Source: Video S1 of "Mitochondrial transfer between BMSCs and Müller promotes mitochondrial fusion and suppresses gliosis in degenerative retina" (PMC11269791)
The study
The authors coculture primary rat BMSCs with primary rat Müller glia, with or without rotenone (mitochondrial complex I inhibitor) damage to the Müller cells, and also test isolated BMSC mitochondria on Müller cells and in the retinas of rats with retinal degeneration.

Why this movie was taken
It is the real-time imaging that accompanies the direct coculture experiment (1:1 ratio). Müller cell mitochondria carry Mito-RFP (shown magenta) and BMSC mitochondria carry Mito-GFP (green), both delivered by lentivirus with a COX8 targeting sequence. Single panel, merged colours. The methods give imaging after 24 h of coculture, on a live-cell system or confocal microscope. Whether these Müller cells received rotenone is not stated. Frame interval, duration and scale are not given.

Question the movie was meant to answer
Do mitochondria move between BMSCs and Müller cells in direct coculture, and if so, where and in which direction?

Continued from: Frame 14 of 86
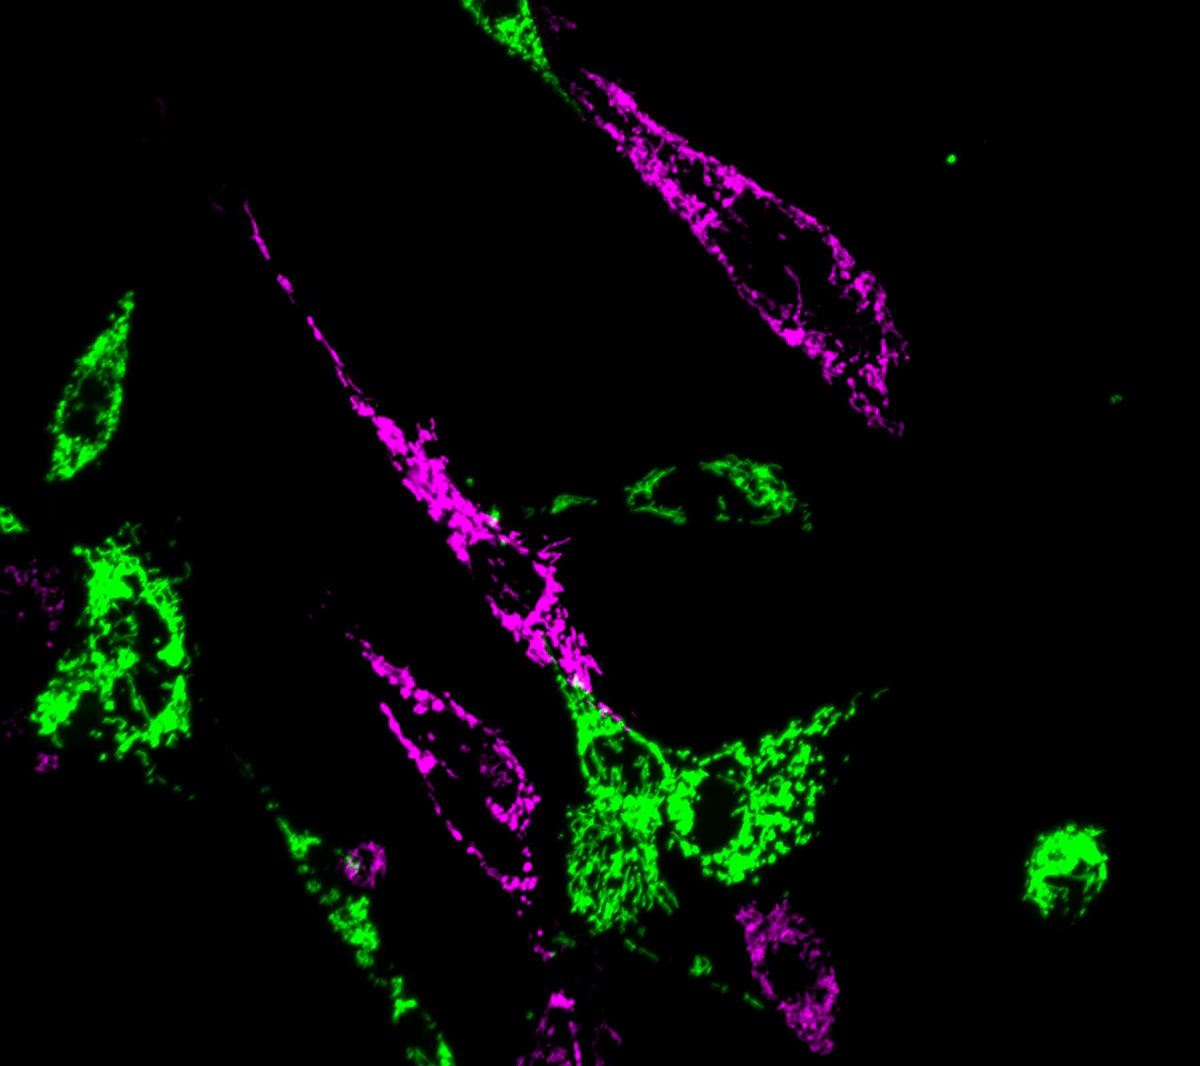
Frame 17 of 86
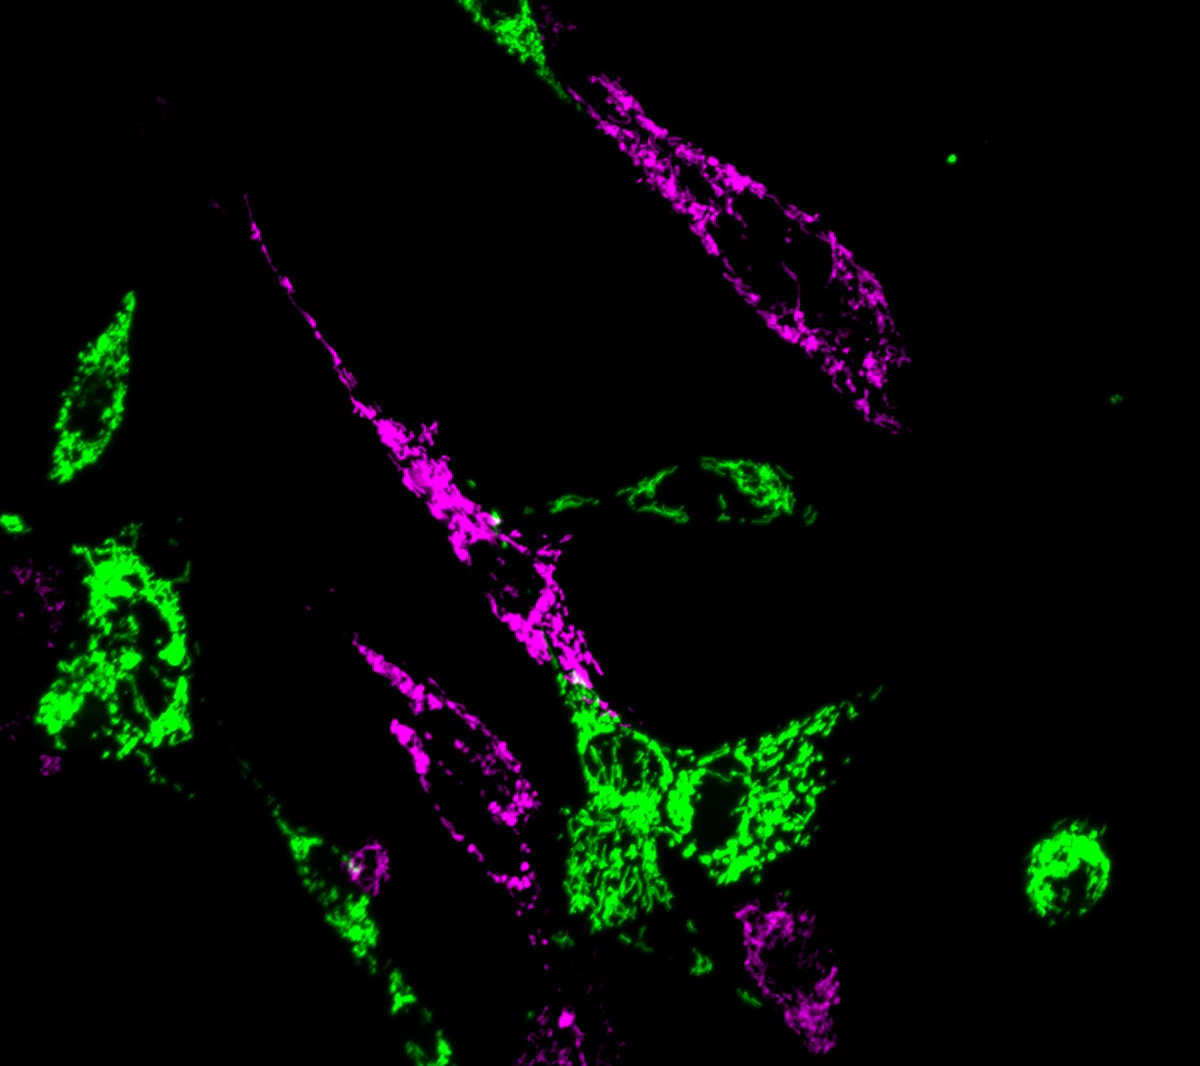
The central Müller cell and the BMSC keep their most durable double-labelled site, at the tip of the BMSC process, while the Müller strand along the BMSC margin breaks into small, mostly single-labelled pieces. Fission, or parts of a thin process leaving focus, could explain that. Coincidence at the tip has now outlasted its neighbours, which fits a shared organelle or stably stacked processes, but nothing moves deeper into either cell.

The site beside the Müller nucleus stays double-labelled and becomes more compact. The side BMSC's nearer mitochondria stretch slightly toward this site, but the separate mitochondrion and faint speck ahead of them do not deliver anything.

In the small Müller cell or fragment, the Mito-GFP spots sit at the edge facing the elongated BMSC, whose faint mitochondria now appear right up to it. Overlap with that BMSC therefore becomes more plausible, without excluding uptake. The neighbouring Müller cell shortens and thickens a strand along one flank, probably by transport or local clustering.

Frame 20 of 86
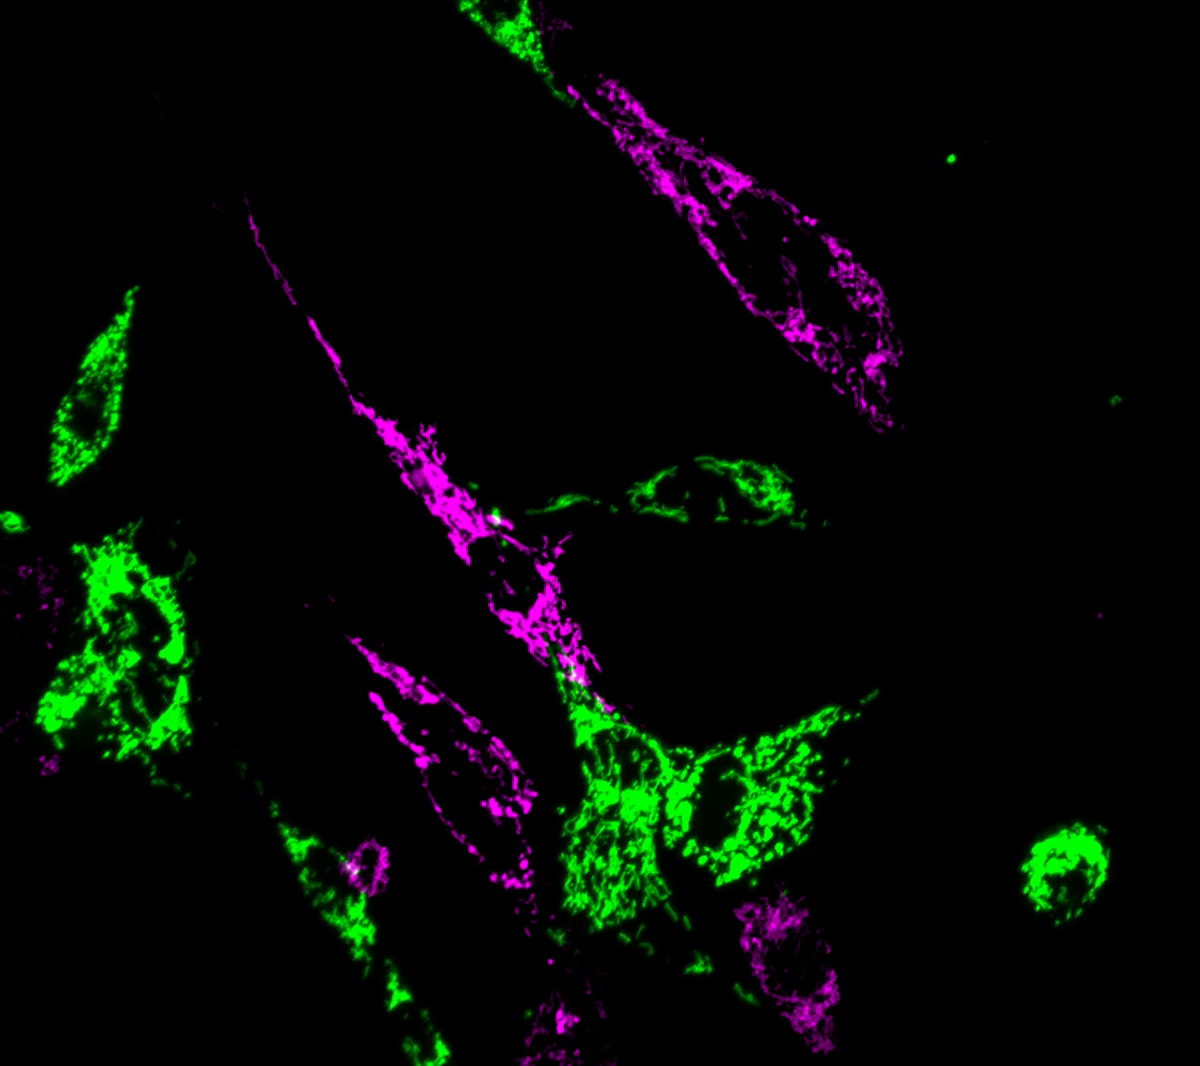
The main BMSC sends a thin mitochondrion out from its tip into the central Müller cell's territory. In frame 19 a slender Mito-GFP extension projects from the tip cluster among the Müller mitochondria, and by frame 20 it has lengthened and curved inward beside the longer rod already there, still joined to the cluster at its base. Pulling by motors along microtubules would draw out a thin tubule like this. It shows the direction of movement, from the BMSC toward the Müller nucleus, but not whether it has crossed a membrane. The tip site loosens as the tubule leaves it, which weakens the case for one stable shared organelle there.

The side BMSC's mitochondrion lengthens until it appears continuous with the faint speck ahead of it, so the speck was probably part of the same process. Its front does not come closer to the Müller cell, and the double-labelled site beside the nucleus stays put, so no delivery is seen.

Mitochondria in the central Müller cell's distal process change from beads into longer threads, probably by fusion or stretching, even as Mito-RFP dims overall, which argues against steadily worsening fragmentation.

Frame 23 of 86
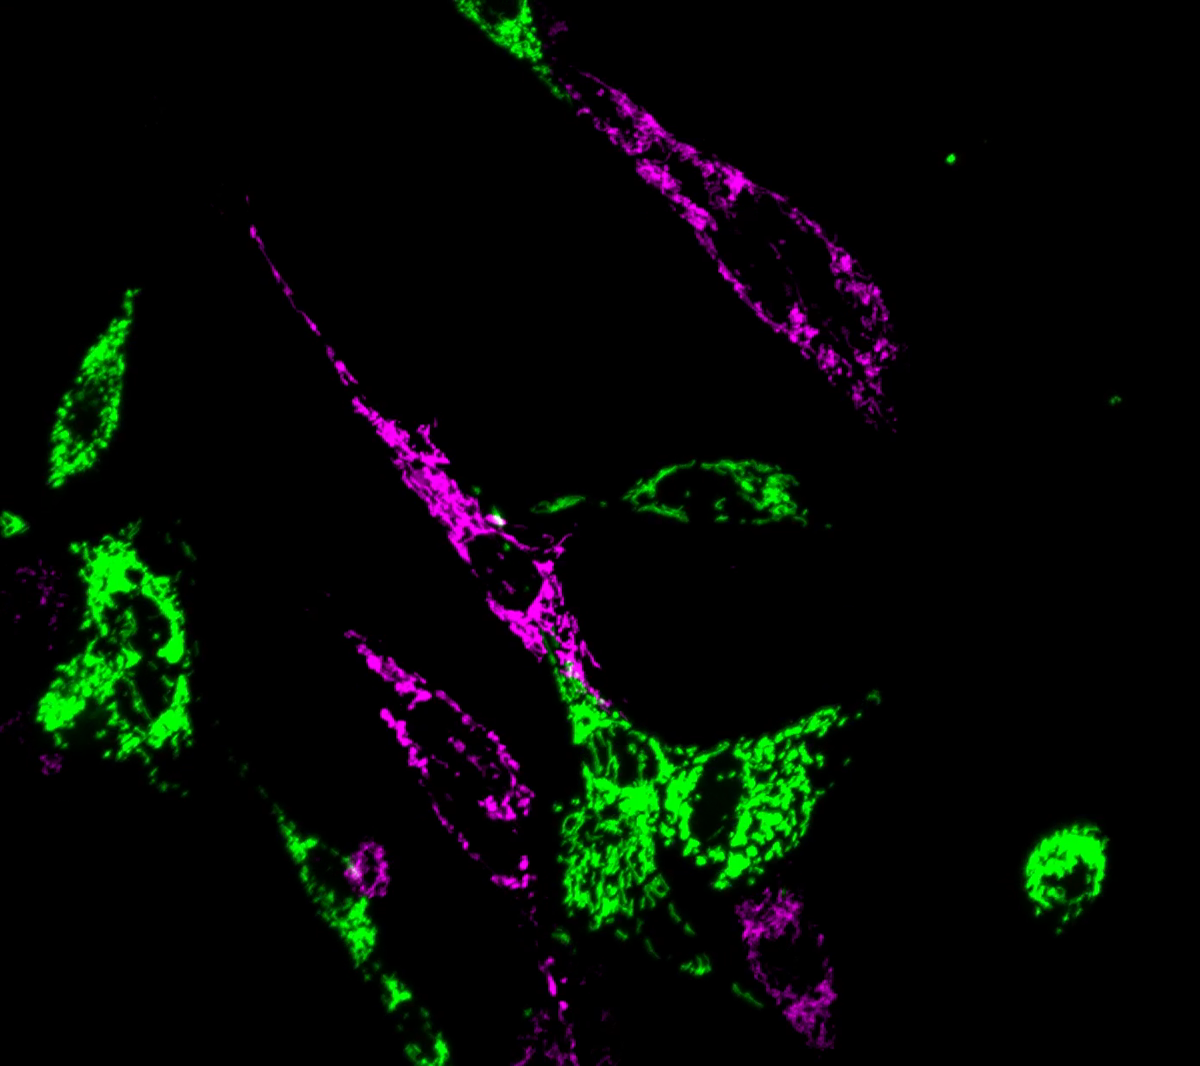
The main BMSC's thin mitochondrial extension breaks free and moves into the central Müller cell's territory. In frame 21 it is a separate short rod just beyond the BMSC tip, probably released by fission of the tubule, and by frame 23 it has advanced most of its own length alongside the longer, stationary Mito-GFP rod. Müller mitochondria around it shift very little, so it travels independently of them. In frame 23 most of it carries Mito-GFP alone, so it has not mixed its matrix with the Müller network. It could be free in the Müller cell or still inside a BMSC process that the longer rod also occupies.

The side BMSC's mitochondrion loses its thin leading end, a small retraction that leaves the gap open. The double-labelled site beside the Müller nucleus nevertheless grows brighter and longer, through added Mito-RFP with steady Mito-GFP, so Müller mitochondria are settling against a resident organelle.

Mitochondria in the central Müller cell's distal process become more beaded again, and the upper Müller cell's mesh breaks into patches, probably through fission and transport with some bleaching.

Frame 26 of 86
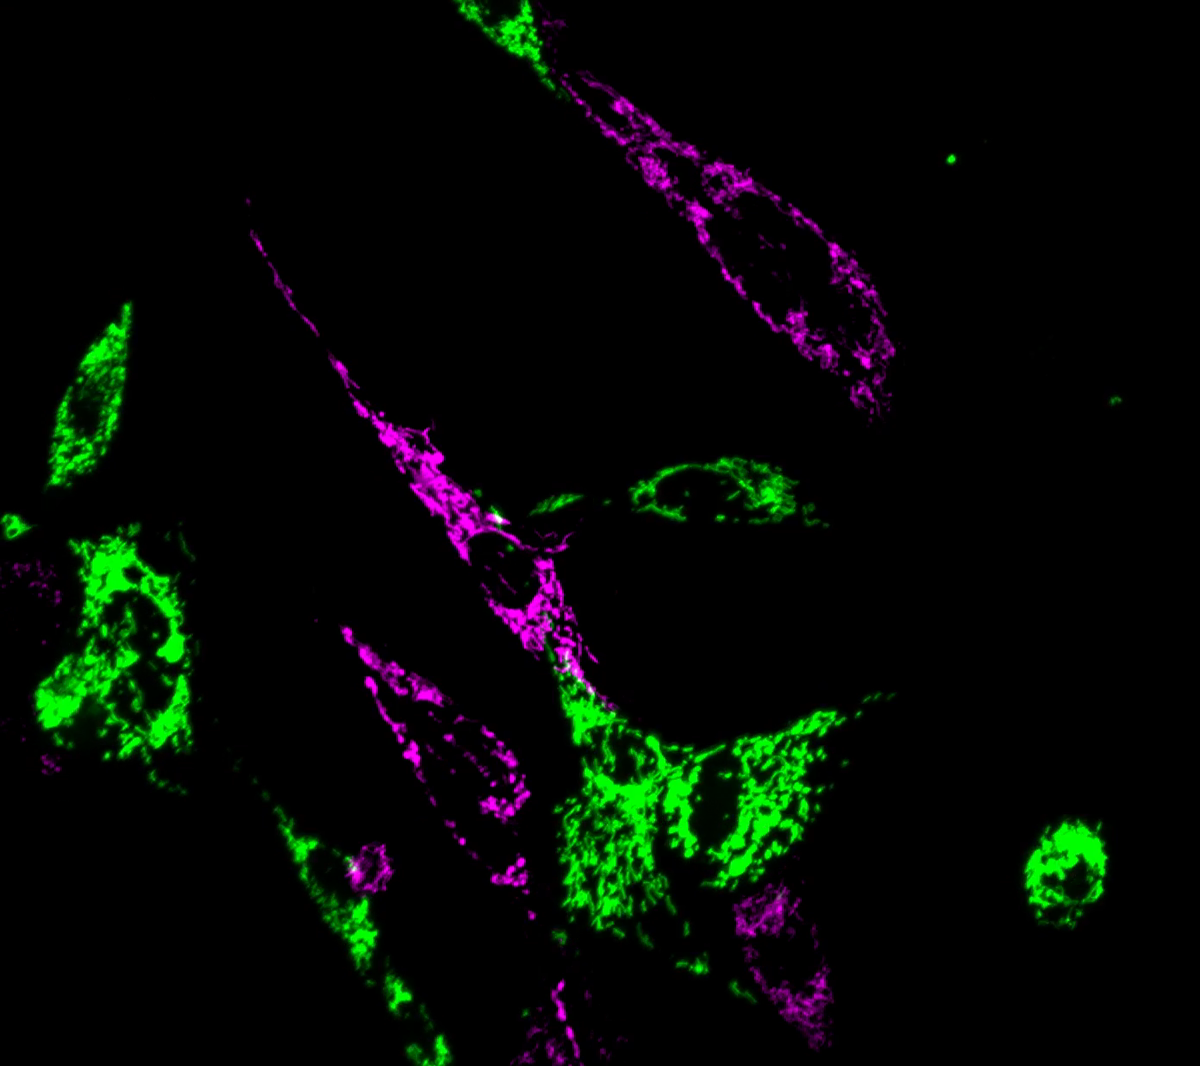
The released BMSC mitochondrion keeps moving toward the central Müller cell's nucleus. It slides past the far end of the stationary Mito-GFP rod in frames 24 and 25, covering about one of its own lengths, then stops in frame 26. It keeps its size at each step, so this is one organelle followed from the BMSC tip, not a piece flickering into focus. Mito-RFP crosses parts of it as it passes Müller mitochondria, without matching its shape, which fits overlap more than fusion.

Frames 24 and 26 repeat frames 1 and 3 in every cell. The opening frames were therefore a later part of the same recording, and the travelling organelle seen there is this one.

At the main contact, the tip site becomes a brighter, curved body by frame 25, and a second site along the BMSC margin strengthens by frame 26, as mitochondria come into register along the shared border.

The site beside the Müller nucleus persists but shrinks slightly, and the side BMSC's mitochondrion does not advance. In the neighbouring Müller cell, flank mitochondria become more beaded even allowing for the dimming label, probably through fission or thinning.

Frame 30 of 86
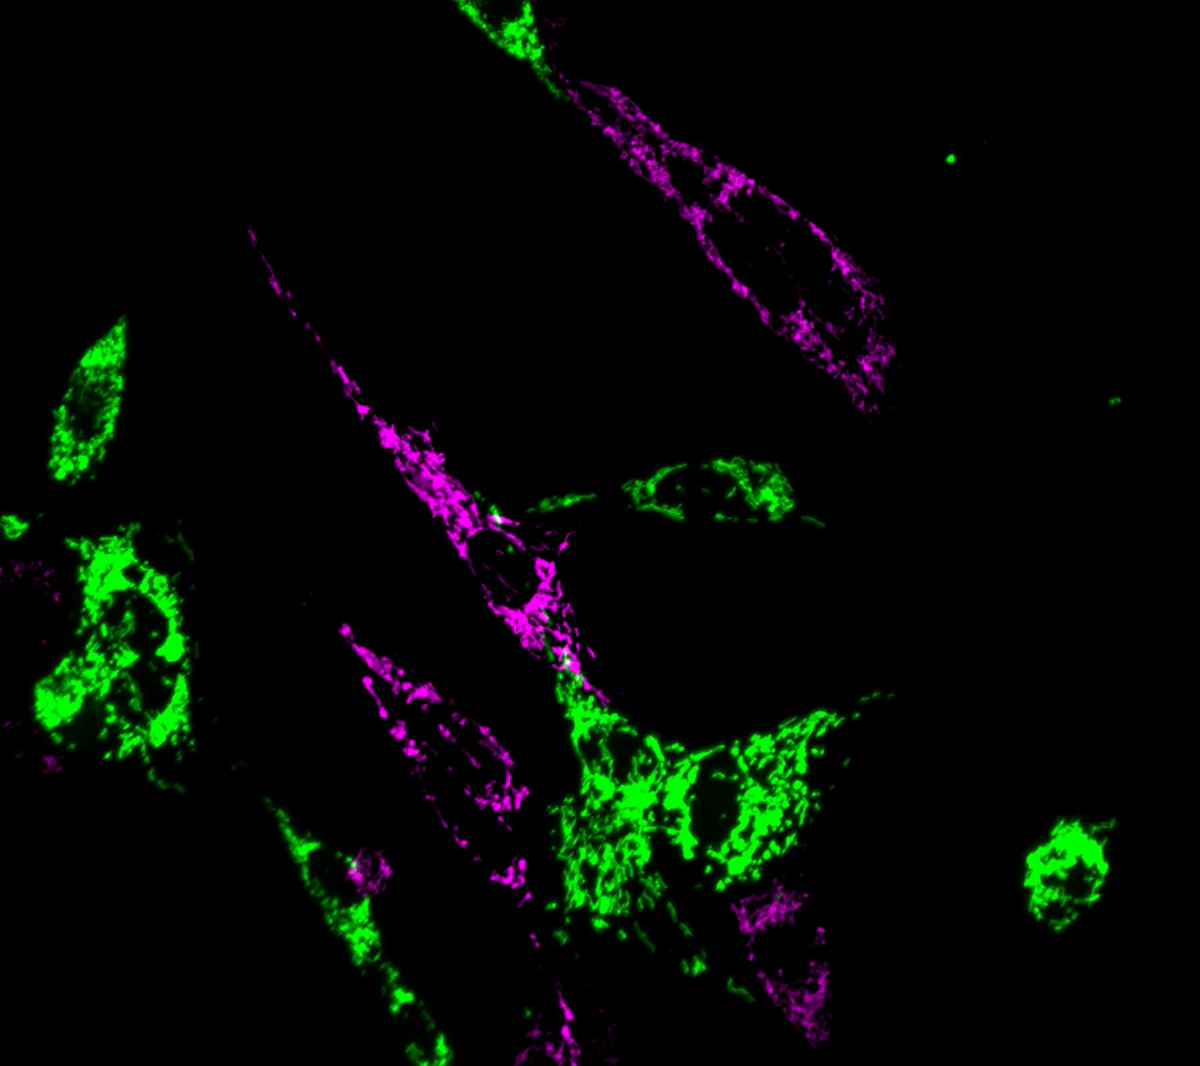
The BMSC mitochondrion within the central Müller cell's territory pauses. It holds its place between the stationary Mito-GFP rod and the nucleus through frame 29, then edges forward by about a quarter of its length in frame 30. It keeps its size and its Mito-GFP, so it has neither left focus nor spread its label into the Müller network. A pause of this kind fits a switch between motors, or docking beside Müller mitochondria. Frames 28 and 29 repeat frames 4 and 5, so part of this pause has been seen before.

At the contact, the curved double-labelled body breaks into smaller spots by frame 27, then tightens into a compact site at the BMSC tip by frame 30, while the margin site weakens. Shifting apposition explains this best, although a small shared organelle at the tip remains possible.

The side BMSC's separate mitochondrion stretches, but mostly back toward its own cell body, so a gap still separates it from the site beside the Müller nucleus.

The main BMSC's lower lobe opens its mitochondria into more distinct threads. The upper Müller cell's patches become finer and dimmer, partly through bleaching.

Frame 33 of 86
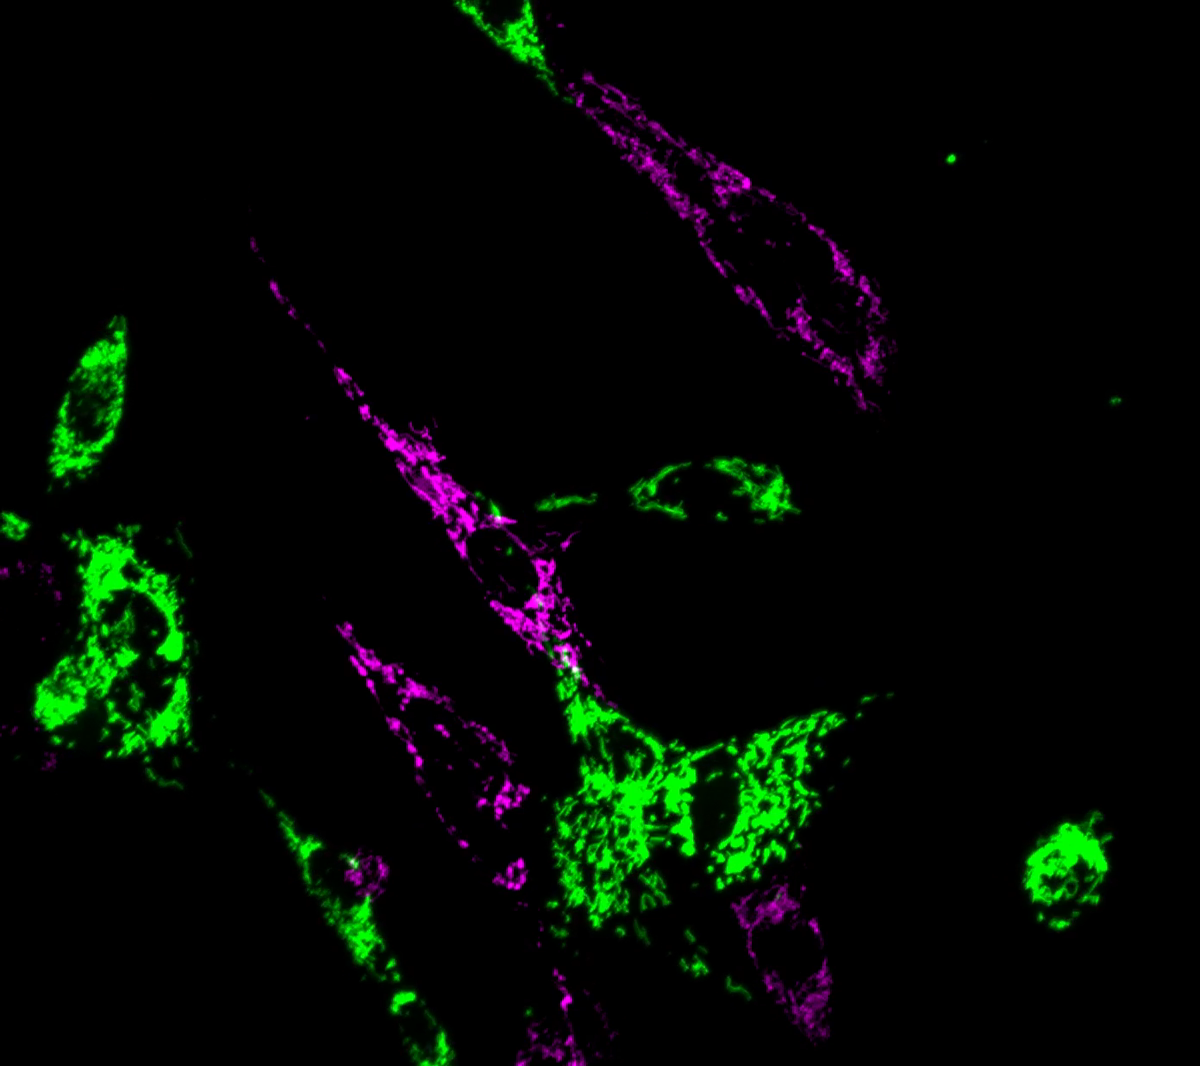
The BMSC mitochondrion travels the rest of the way to the central Müller cell's nucleus. From frame 30 to frame 33 it advances nearly its own length and comes to rest at the nuclear edge facing the contact, where it makes the double-labelled site seen in frames 32 and 33. Since separating from the BMSC tip in frame 21 it has covered about two of its own lengths relative to the stationary rod, while nearby Müller mitochondria shifted little. Müller mitochondria now cover most of it, but the two labels do not share one shape, so contact or stacking is seen, not fusion. Frames 31 to 33 repeat frames 7 to 9, so this is the same arrival, not a second one.

At the contact, the compact tip site is joined by a second beside the BMSC margin, and a new thin Mito-GFP extension projects from the BMSC tip into the Müller network.

The side BMSC draws in mitochondria from its far process, and the leading end of its separate mitochondrion shortens. Mito-RFP over the site beside the nucleus falls while its Mito-GFP holds, so that overlap is partly reversible.

